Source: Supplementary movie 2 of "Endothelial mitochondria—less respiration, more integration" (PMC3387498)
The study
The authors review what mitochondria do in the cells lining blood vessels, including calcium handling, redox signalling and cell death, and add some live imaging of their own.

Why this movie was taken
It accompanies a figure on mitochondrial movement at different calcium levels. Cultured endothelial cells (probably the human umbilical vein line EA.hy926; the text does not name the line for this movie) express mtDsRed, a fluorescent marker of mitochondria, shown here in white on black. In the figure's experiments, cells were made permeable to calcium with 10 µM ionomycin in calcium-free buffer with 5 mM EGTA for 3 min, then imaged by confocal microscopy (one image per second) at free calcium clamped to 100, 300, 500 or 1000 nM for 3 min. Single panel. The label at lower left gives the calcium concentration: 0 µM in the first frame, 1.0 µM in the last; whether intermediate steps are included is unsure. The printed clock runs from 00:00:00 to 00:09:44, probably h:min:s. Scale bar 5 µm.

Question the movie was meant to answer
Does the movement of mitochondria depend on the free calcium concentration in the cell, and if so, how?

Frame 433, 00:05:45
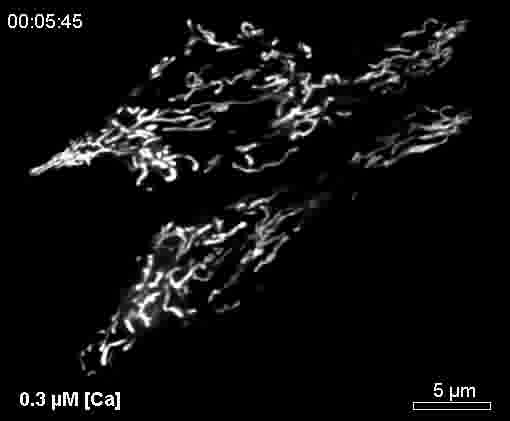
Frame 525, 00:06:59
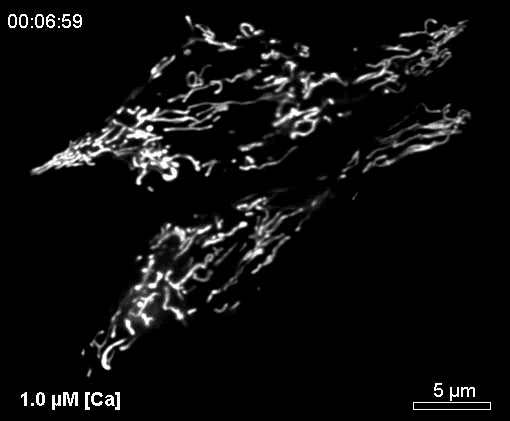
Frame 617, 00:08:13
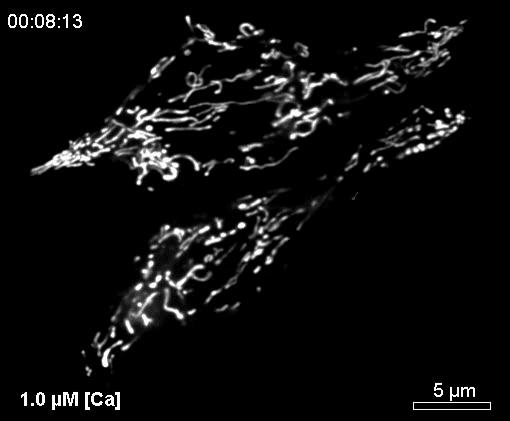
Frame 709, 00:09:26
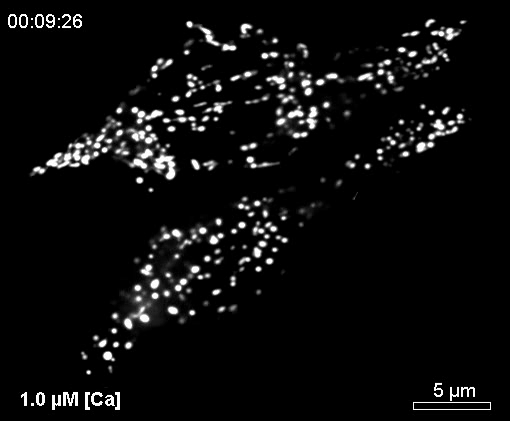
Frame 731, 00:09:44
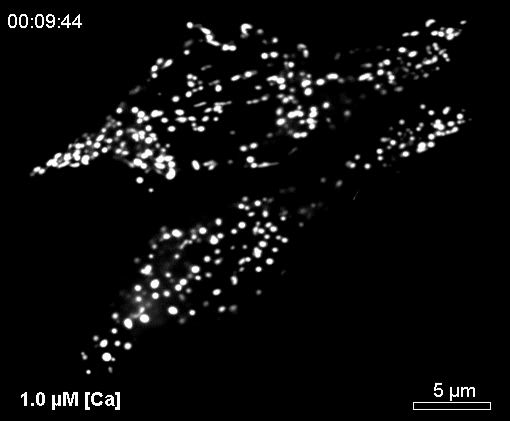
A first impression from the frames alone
Both cells stop moving together but fragment at different times. After the 1.0 µM step the notes place the slowdown in the two cells within a few seconds of each other. Fragmentation comes more than a minute later and is staggered: the lower cell is heavily beaded at 08:19-08:37 while much of the upper cell is still tubular. If slow calcium loading alone delayed the upper cell, its arrest should lag too. This suggests that arrest reads cytosolic calcium quickly, while fragmentation depends on a slower, cell-specific quantity such as matrix calcium, membrane potential, ATP or phosphate. That mechanism is inference. Only two cells were seen.

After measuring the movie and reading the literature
Mitochondria stop moving first, then break up
In one movie of two neighbouring cells raised to 1 µM calcium, mitochondria in both cells slowed strongly and then, about 1.5 to 2 minutes later, rounded into beads about 15 seconds earlier in one cell than in the other; whether the two cells stopped moving at exactly the same moment cannot be resolved.

First, what is missing. The claim that arrest and fragmentation obey different variables needs calcium, matrix and potential readouts in many cells, and a long no-calcium control. None exists here. There are two cells, one movie and one calcium sequence. The one test that could be run, whether the arrest times are precise enough, came out against the claim: splitting one cell's tiles at random and comparing the halves gives spurious differences of up to about 9 s in the upper cell and 22 s in the lower.

What is seen is a clear sequence in 2 of 2 cells. The label reaches 1 µM at about 360 s. Motion then falls to 27-29% of its pre-step level by one measure, but only to 53-61% by another, and part of the decline had begun before the step. About 85-110 s after the slowing, tubules bead. The lower cell leads at 10, 25 and 50% completion, by 14-17 s; 19 of 20 lower tiles precede the upper median, and 15 of 16 do so when the ambiguous right-hand process is left out. Object shape and direct viewing agree; drift is at most 0.1 px.

What is not established is simultaneous arrest. The lower cell's half-time is 6-12 s later, with intervals that include zero. If the upper cell merely ran on a slightly slower common clock, its arrest should lag by only 3-5 s, which these data cannot detect. So the first reader's argument against slow calcium loading fails for lack of resolution. A single calcium ramp with an early threshold for arrest and a later one for beading remains viable. A light-damage contribution also remains open: fluorescence falls by 40-50% and roundness drifts before the beading.

Beading also starts at the cell ends in the upper cell (rho -0.55, 28 tiles); the lower cell shows only a non-significant trend. Supply through thin regions is one possible reason, untested.

The source paper uses the movie for motility. Fig. 2, the only figure of this experiment, plots mean motility without morphology or timing; Figs 1 and 3 are a rendering and a scheme.

Calcium-driven arrest and rounding are each known, and stalling with fission under one stimulus is mentioned for neurons. The nearest opened paper finds rounding that needs MIRO-1 but not mcu-1, which speaks against assuming matrix calcium; astrocyte data lean the other way. What is left is a paired timing in two cells: real for fragmentation, unresolved for arrest, and silent on mechanism.

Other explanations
1) One cytosolic calcium ramp with two thresholds and slightly different loading (about 0.4). For: predicted arrest lag of 3-5 s is unresolvable; ends-first in the upper cell fits faster entry in thin parts. Against: the arrest point estimate has the opposite sign, though its CIs include zero; about a minute at low motion under a nominal clamp. 2) Phototoxicity or general decline (main cause about 0.15; contribution more likely). For: fluorescence falls about 40-50%, motion declines and roundness drifts before the beading, no long no-calcium control. Against: beading is abrupt, about 2 min after the step. 3) Perfusion or local delivery front (about 0.1). For: the right-hand process beads first. Against: x position does not predict onset in the upper cell (rho 0.006), where both ends precede the middle. 4) Drift, focus, compression or saturation artefact (below 0.03 for the stagger): drift at most 0.1 px; saturated pixels rise from 0.7% to 1.6% as beads condense, which may shift levels slightly but not make two cells differ in object shape by 15 s or more. Slow focus change was not measured separately.

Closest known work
Nearest opened: PMC7044169 (passages read). Same: raised cytosolic calcium, by wound or ionomycin, turns tubular mitochondria round within minutes; it is Drp1-independent, needs MIRO-1, and does not need mcu-1. Different: worm epidermis, and no passage read pairs arrest time with rounding time in a cell. What is left as new: the paired timing in 2 endothelial cells of one movie, and ends-first beading in 1 of them. PMC6798875 (passages read): ionomycin fragments human fibroblast mitochondria over 20 min; summarises the Miro1 'shape transition' of Nemani 2018 (PMC5973819 not available). PMC2670979 (opened with a search that gave motility passages but none on mitochondrial fragmentation; abstract): calcium binding to Miro1 stops mitochondria in neurons. PMC2668765 (passages read): says the same conditions that fragment ER cause stalling and fission of neuronal mitochondria, so the pairing itself is known. PMC4755738 (passages read): ionomycin actin burst, half-time about 28 s, then Drp1 and more fission. PMC12167414 (passages read): astrocyte fragmentation in 10-30 min needing store-operated and mitochondrial calcium entry, which favours a matrix role. PMC6148003 (passages read): calcium influx, DRP1 fission, motility lost at 24 h. PMC9647522 (passages read): calcium ionophore, depolarisation before high-conductance permeability transition. PMC11012113 cites Saotome 2008, which I did not open; an id tried from memory was not available.

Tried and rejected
'Arrest is simultaneous within seconds': dropped after the injected-shift control. 'Ends first in both cells': narrowed to the upper cell. 'No trend before beading': withdrawn, roundness drifts earlier. 'Keyframe pulses are shared by both cells': withdrawn, not measured. Right-to-left perfusion sweep: not supported in the upper cell. Brightness as the cause of ends-first: does not remove it in the upper cell. Right-hand process driving the stagger: no, the body alone leads. Single sigmoid per region: some widths reached their bounds, so normalised tiles were used; one binary-measure fit also reached its width bound. A lower tail tile with onset 462 s is an outlier in a region that moves.

